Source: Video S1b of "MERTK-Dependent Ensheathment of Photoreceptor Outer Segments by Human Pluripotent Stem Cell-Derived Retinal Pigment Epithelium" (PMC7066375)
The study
The authors grow retinal pigment epithelium (RPE) from human embryonic stem cells, add photoreceptor outer segments (POS) isolated from pig eyes, and test how different ligands and the receptor MERTK affect what the RPE does with them.

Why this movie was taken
It is the MFGE8 condition of a live-imaging series. MFGE8 is a ligand of the αVβ5 integrin receptor. Wild-type RPE on Transwell membrane was primed for 1 h with 5 µg/mL MFGE8, then given whole, unfragmented POS about 3 h before imaging. The apical surface was viewed with an upright confocal (Airyscan, 40× dipping objective). Single panel. Green: POS labelled with AF488. Magenta: by the text, actin labelled with SiR-actin. The printed clock runs from 0 to 92 minutes, with 0 being the start of imaging. The length of the scale bar is not stated for the movie.

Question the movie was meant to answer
Do the size, shape and position of whole POS on MFGE8-treated RPE change over time, and does the actin signal change near them?

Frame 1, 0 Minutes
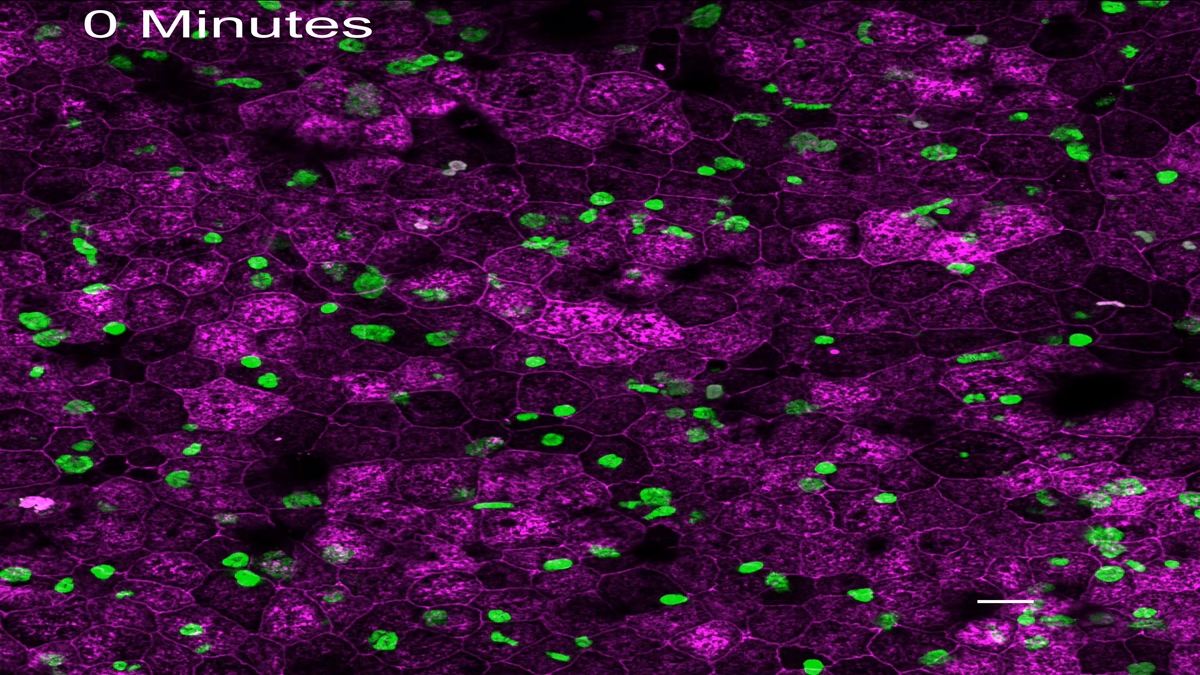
The retinal pigment epithelium is a polarized monolayer that, in the eye, clears the tips shed by photoreceptors. In other work, MFGE8 bridges phosphatidylserine exposed on outer segments to αVβ5 integrin on the apical surface, while MERTK, activated by Gas6 or protein S, drives the actin remodelling that engulfs them (PMC7691529). This experiment asks what RPE primed with MFGE8 does to whole POS: hold them, reshape them, bite pieces off or swallow them.

About three hours after feeding, the epithelium is intact. SiR-actin outlines closely fitted polygonal cells through their junctional actin belts, and the mottled signal inside those outlines is probably apical microvilli and cortex. That apical signal differs strongly between neighbours, reflecting either real differences in actin organization or cells sitting at different heights in the optical section; the dark gaps may be places where the surface leaves the focal plane.

The cells already carry well over a hundred AF488-labelled POS, scattered singly or in small clusters over cell faces and borders. The picture appears widened nearly twofold, so cells and POS look flatter than they are; allowing for that, most POS are compact and nearly round, with some rods, irregular bodies and a few small specks. A few POS overlap with SiR-actin signal, which could mean actin gathered around them or dye taken up by the POS themselves. One plane cannot separate bound from internalized POS, so this is the baseline.

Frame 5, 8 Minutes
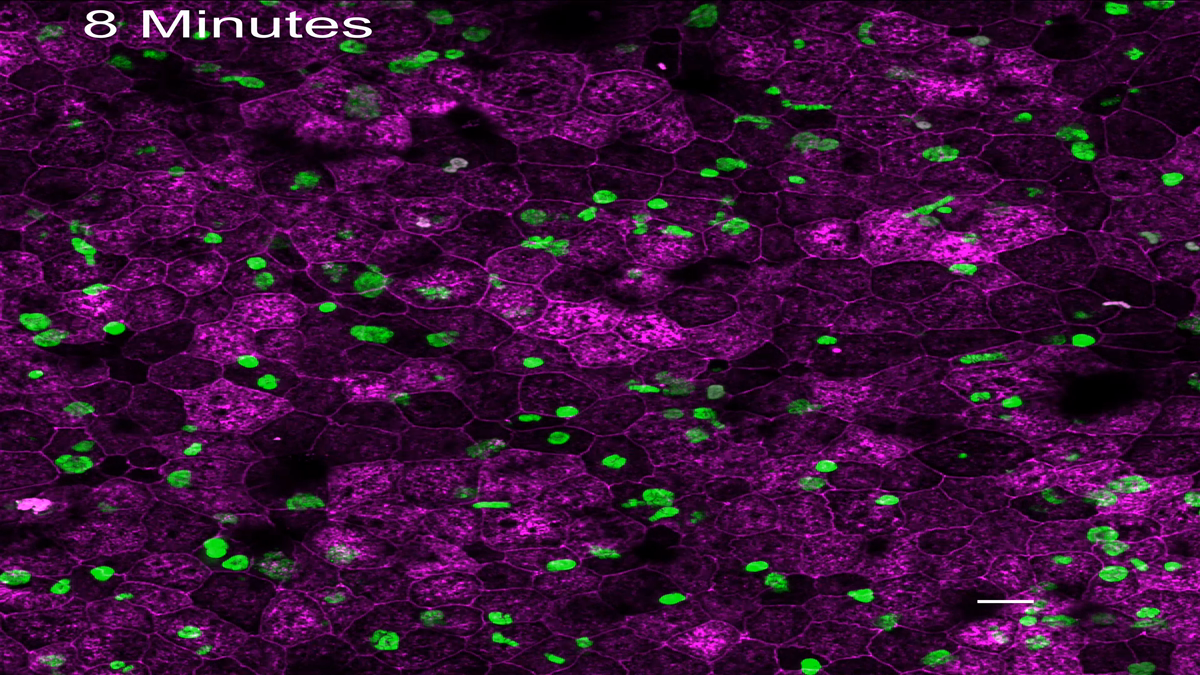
The RPE is mostly holding its cargo in place. Over these eight minutes nearly all POS stay on the same cell faces or borders with recognisably the same shape, as expected for particles tethered at the surface. αVβ5 integrin with MFGE8 could provide that tether, though POS already inside the cells would also stay put.

One pair of bright, touching POS shows the contrast between firm and loose attachment. One partner, recognisable by its dark centre, stays fixed against the cell junction beside it. The other lies just across that junction at 0 minutes, has turned against its partner by 4 minutes, and by 8 minutes lies on the partner's far side, about two POS diameters from where it was. The simplest reading is one loose POS rolling around an anchored one and over a cell border, which places it outside the cells. At 4 and 8 minutes it looks double-lobed, probably because it moved during the scan, so its outline does not show biting or swallowing. Fluid flow or apical microvilli could have moved it.

Nearby SiR-actin shows no clear new ring or cup, and the junctional network stays intact. The cells show no resolvable engulfment so far.

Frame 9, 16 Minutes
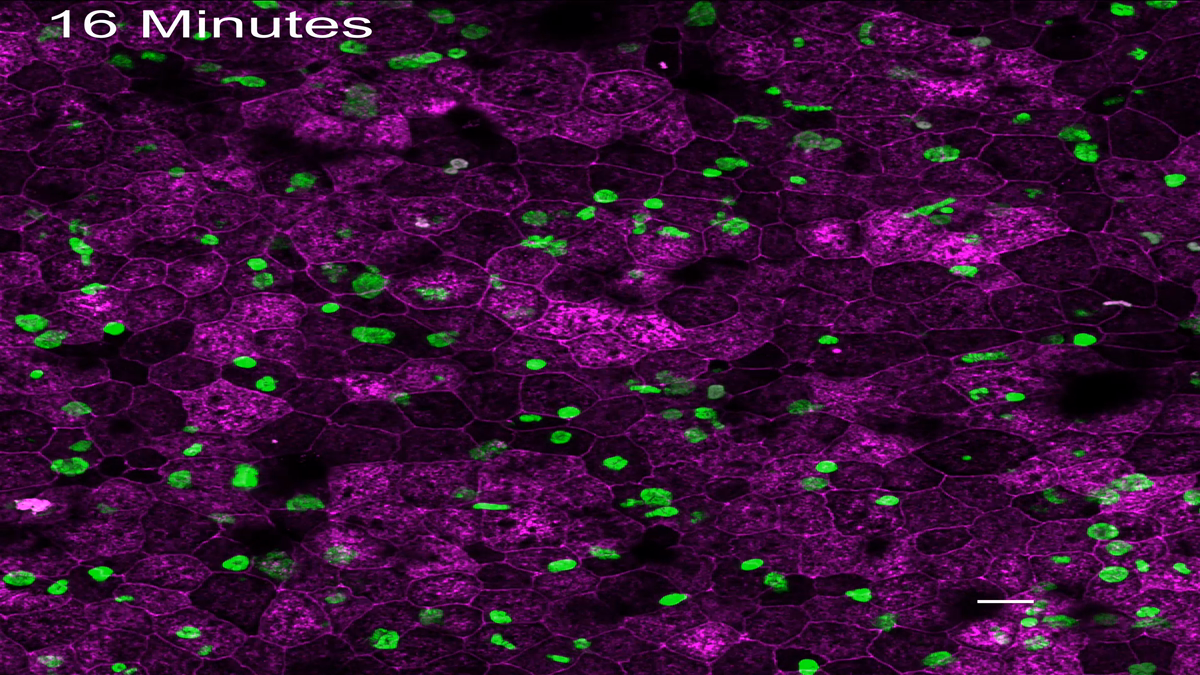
The RPE keeps its hold on nearly all its POS, but the loose member of the bright pair wanders off. By 12 minutes it has moved less than one POS diameter further and looks compact, lying near the next cell border. By 16 minutes it is gone from that spot, and a similar bright body lies about three to four POS diameters away, over another cell. It is probably the same particle, though one POS detaching while another settled from the medium would look alike. The former partner has not moved, so the two were touching but not bound to a common anchor.

Moving over more than one cell in this time means this POS is still outside the cells and poorly tethered, perhaps with few integrin contacts; fluid motion or microvilli could have moved it. Its changing outline, compact at 12 minutes and tall and fuzzy at 16, probably reflects tumbling or motion during the scan, so it is not evidence of biting.

The other POS keep their shapes, and SiR-actin shows no persistent new cup or ring beside them. The cells are still mostly holding, without visible engulfment.

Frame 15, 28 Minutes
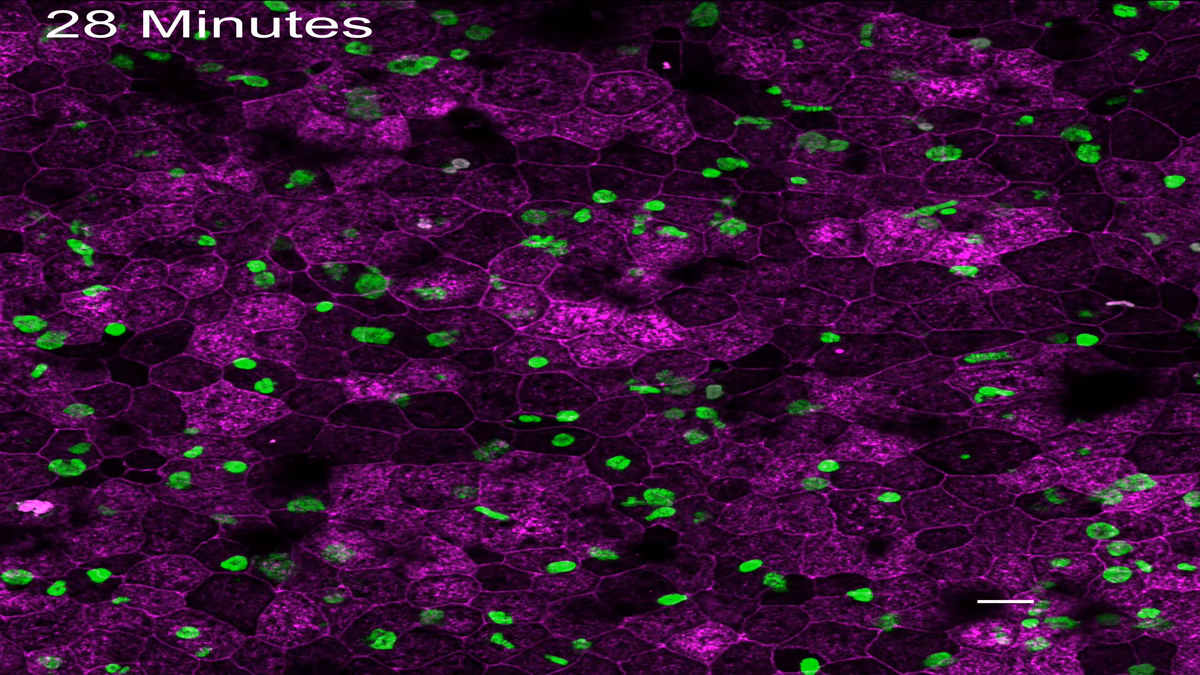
The RPE recaptures its stray POS while another loosely held POS tips over and lies down. The stray body is compact again by 20 minutes, resting on a cell border, then settles a fraction of its length inside one cell. This fits the idea that its tall outline at 16 minutes came from tumbling or motion during the scan, and it has probably gained new contacts with the apical surface.

On an actin-rich cell, a compact bright POS slides against a kidney-shaped neighbour. It lengthens from 20 minutes, and by 28 minutes it is a head with a tail, nearly twice as long as at 16. The AF488 signal of this pair rises slightly rather than falling, so an elongated POS tipping from upright to flat, bringing more of itself into the plane, explains this better than losing a piece; stretching by the cell remains possible. The actin-rich spot it slides over was already there, so their overlap at 20 to 24 minutes is not a new cup.

A separate rod, lying flat at 16 minutes, tilts by nearly 30 degrees as one end swings and the other stays nearly fixed, as expected if only one end is held. SiR-actin forms no clear new cup or ring beside these POS, and most others keep their size and shape.

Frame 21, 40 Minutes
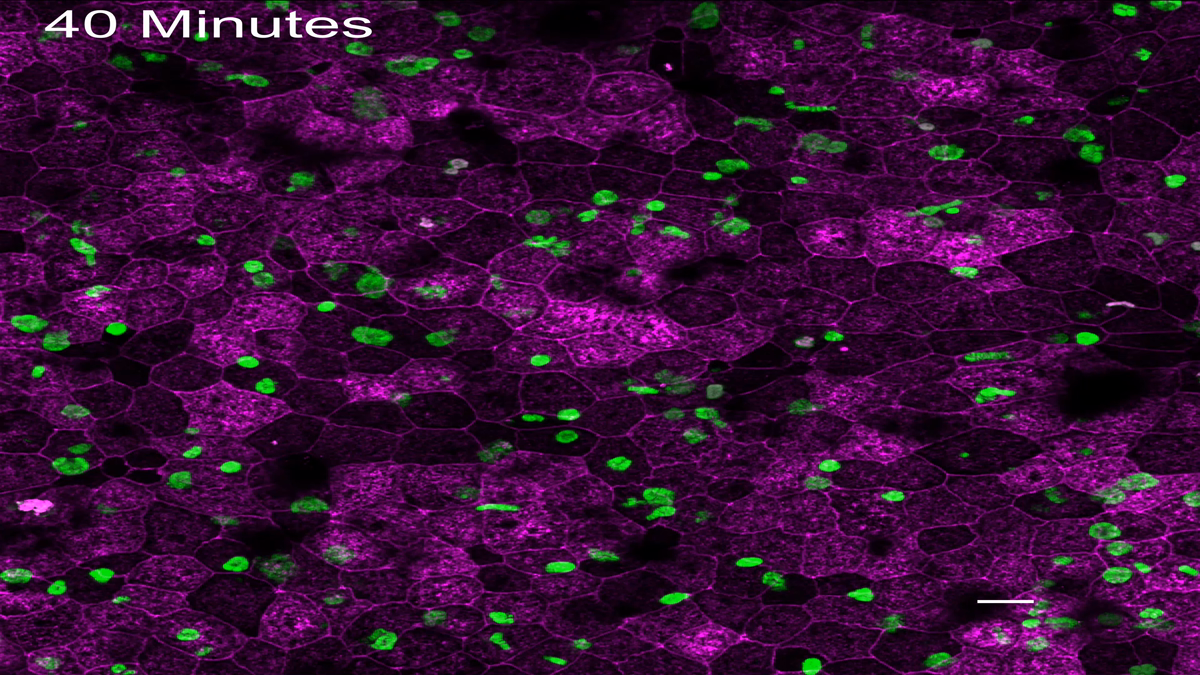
The RPE keeps its tethered load while another body probably arrives from the medium. At 32 minutes the cell face beside one bright POS is empty. By 36 minutes a pale body carrying both AF488 and SiR-actin signal lies there, and by 40 minutes it has shifted by about half its length. It could also have rolled in from elsewhere or risen into focus, and its changed outline fits reorientation better than biting. Because it is already double-labelled when first seen, with no actin build-up beforehand, its SiR-actin signal probably came with it, as dye or actin in the particle. Overlap alone is therefore weak evidence for a phagocytic cup.

One small POS in an actin-rich patch behaves differently. The SiR-actin signal over it falls by more than half between 28 and 40 minutes, leaving a dark hollow edged by actin, while the actin around it keeps its strength and the POS itself dims only modestly. A cell opening a cup or pocket around a POS could do this; so could a change in the height or tilt of this POS, or loss of labelled material lying on it. This is the first possible actin response beside a POS, in one case only.

The rod that had tilted by 28 minutes swings back to lie flat, supporting a reversible pivot on a partial attachment. Most other POS keep their shape without a new actin ring.

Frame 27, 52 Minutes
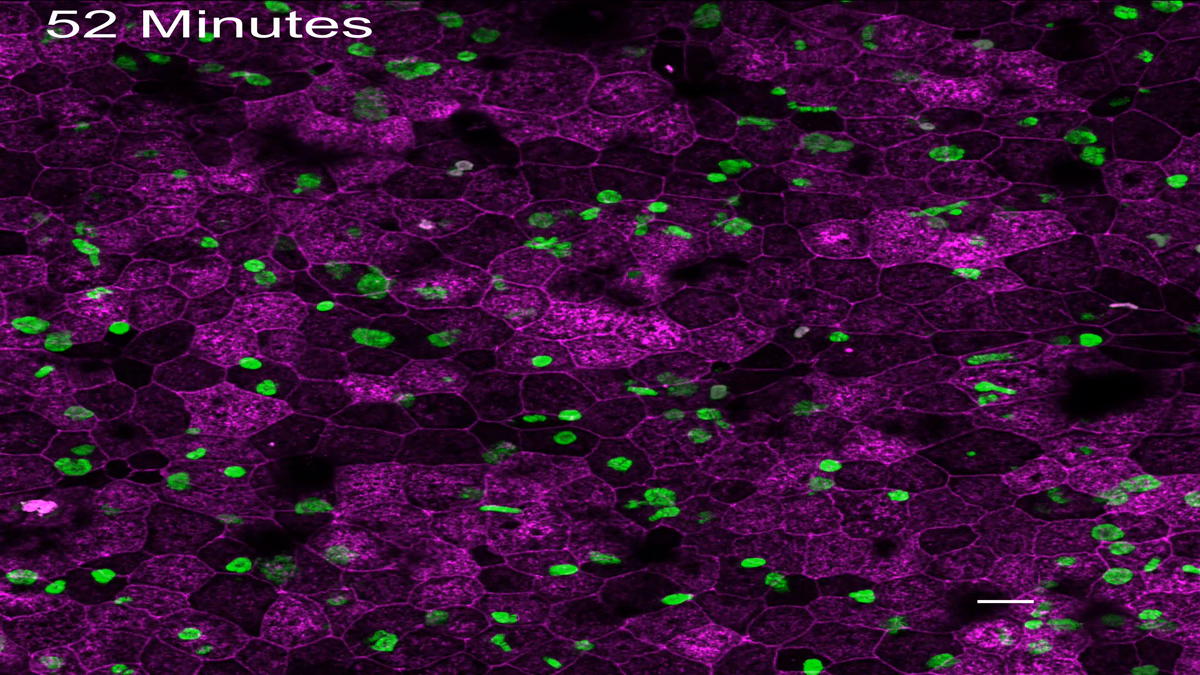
The RPE keeps most of its load tethered, but two loosely held bodies are still moving. The double-labelled body that appeared at 36 minutes has moved about one body length across the cell face by 44 minutes and looks broader. By 48 minutes it has come partway back toward the neighbouring bright POS and become a small, tilted oval, which it still is at 52. This suggests rocking or rolling on a few contacts; its smaller outline could come from turning edge-on, and no detached piece is visible. Its SiR-actin signal travels with it, strengthening the idea that the particle itself carries it.

The head-and-tail POS lifts its head away from its neighbour between 40 and 48 minutes and appears slimmer and longer. Beneath it, the kidney-shaped neighbour now shows as two small adjoining bodies. The neighbour may simply have been uncovered or turned; a split cannot be excluded, but it was already lobed before the pair touched.

The small POS in its actin-edged hollow loses about a fifth of its AF488 signal by 52 minutes while most POS barely change, and SiR-actin over it stays low. Sinking or early uptake fits this, and so would a local tilt or focus change. Elsewhere firm binding without resolvable engulfment dominates.

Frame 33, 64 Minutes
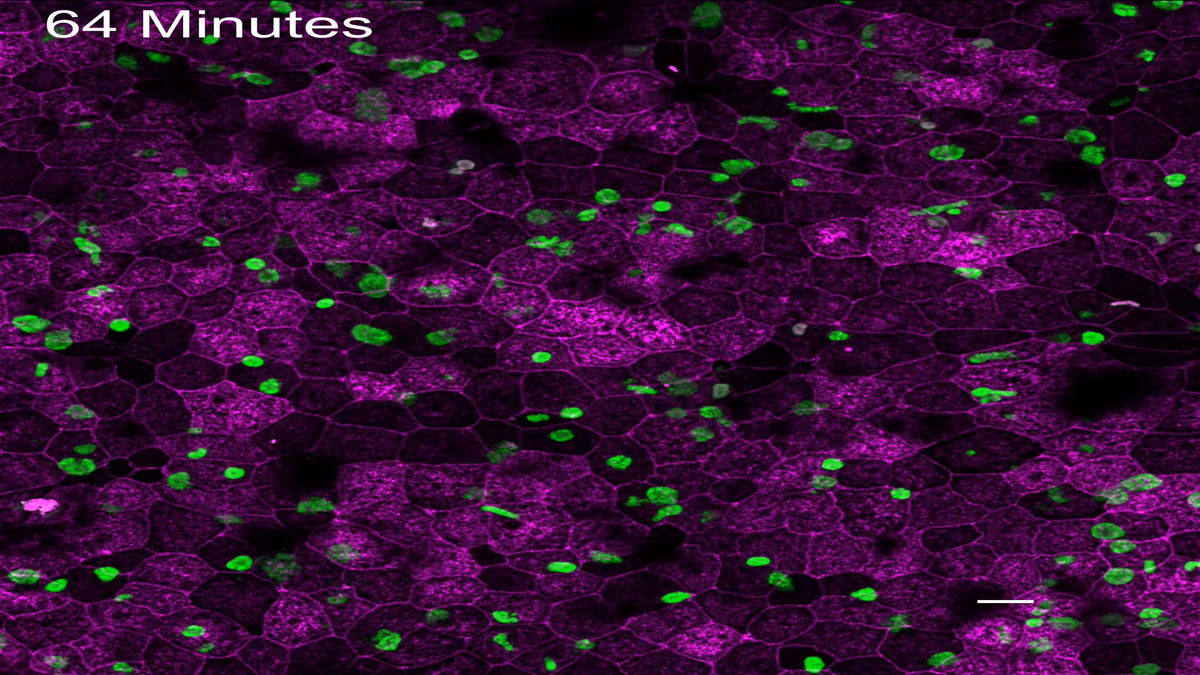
The RPE is still holding its POS rather than visibly consuming them, and its most mobile cargo has settled. The double-labelled body that rocked across its cell face between 36 and 48 minutes now stays in place near its bright neighbour with almost constant size. It has probably gained contacts with the apical surface, though reduced fluid movement would look the same.

Partial attachment persists elsewhere. The rod that swung back flat by 40 minutes tilts again, from about 10 degrees at 52 minutes to nearly 30 at 64, with one end nearly fixed. This repeat strengthens the idea of a lasting tether at one end. The head-and-tail POS swings back toward the two small bodies beneath it by 60 minutes and stays there; neither fusion nor pinching-off can be resolved. Another short rod abruptly looks compact at 56 minutes and remains so, which fits one end tipping up out of the plane better than a bite, since no fragment appears.

The actin-edged hollow around the small dimming POS persists, the one site where slow uptake is a candidate. Other POS gain no persistent cup or ring, and the junctional belts remain intact. More than an hour of imaging therefore favours stable binding with local pivoting, although slow uptake below this plane could be missed.

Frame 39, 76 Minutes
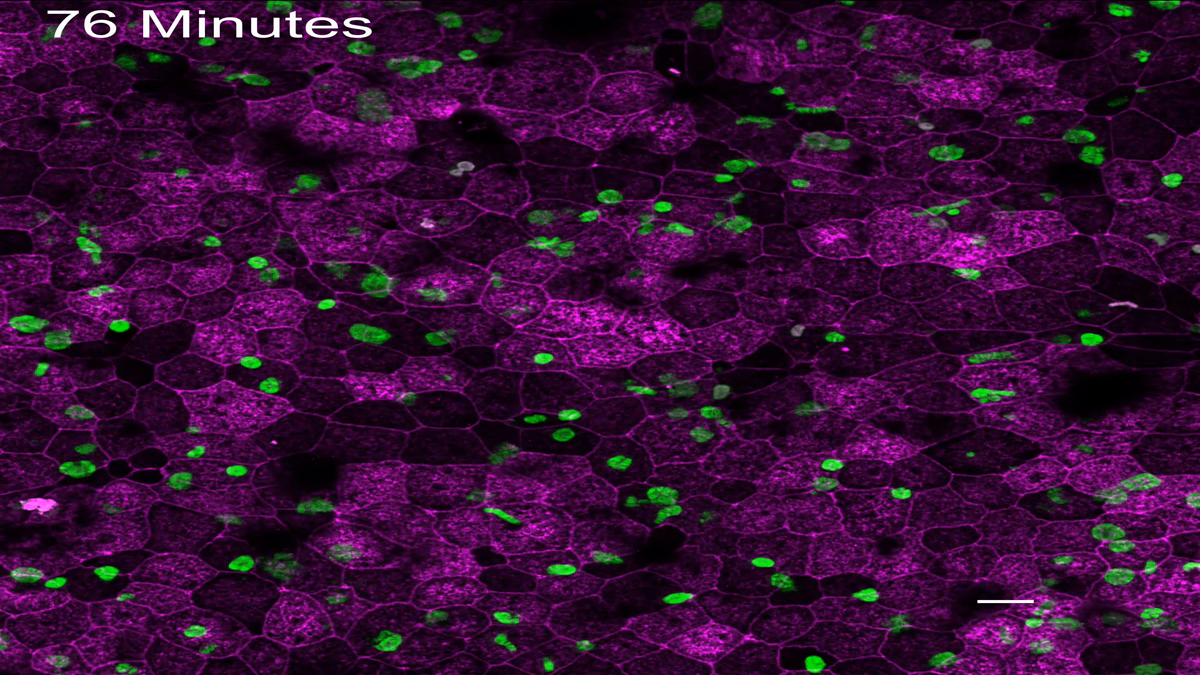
The RPE is holding its POS in an almost unchanged arrangement: over these 12 minutes no POS clearly leaves, arrives or crosses a cell border, and single POS and clusters keep recognisable outlines. The small shifts shared by POS and cell borders are stage or tissue drift, not transport.

The double-labelled body stays beside its bright neighbour and its visible outline shrinks gradually, by about a fifth. POS across the field also dim and shrink slowly, as bleaching would cause, so this needs no renewed rocking and no bite; no fragment appears. The rod remains tilted and dips slightly further, consistent with one end still being tethered.

The small POS in the actin-edged hollow keeps dimming a little faster than most, with the hollow still open, so it remains a possible slow uptake. SiR-actin shows no persistent cup or ring around the other POS, and junctional belts stay intact. More than four hours after feeding, this fits αVβ5-type binding outlasting any visible engulfment, although POS internalized before imaging could look equally stationary, and this movie alone cannot show that MFGE8 is the cause.

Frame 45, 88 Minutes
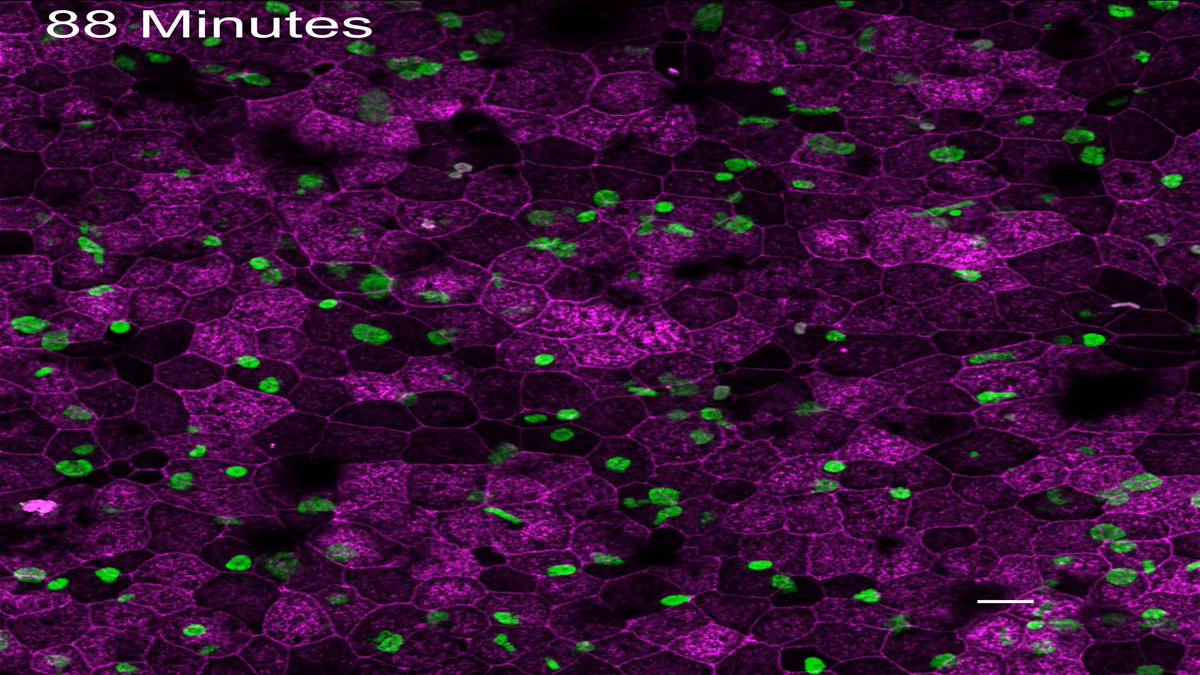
The RPE keeps its POS tethered, while at least one unbound POS probably passes over it without being caught. At 84 minutes an AF488-positive, beaded train lies obliquely across several cells that carried nothing there at 80 minutes, and by 88 minutes it is gone, leaving no new POS along its path. A single POS drifting during the line-by-line scan would be drawn repeatedly in this way, so the train is more likely one moving particle than a long outer segment or a row of fragments; a brief passing chain of POS is the alternative. A similar streak lasts one time point in this study's recording of MERTK-mutant RPE. Free POS therefore still seem to be in the medium, which supports the earlier suggestion that some bodies arrive from there.

The attached POS near its path barely move, so binding resists whatever carried the visitor. The double-labelled body stays beside its neighbour and the rod stays tilted. The head-and-tail POS does shift, its head settling down over the two small bodies from 84 minutes so that they become hard to separate. SiR-actin shows no lasting response along the path and no new cup elsewhere: holding, without resolvable engulfment, continues for most POS.

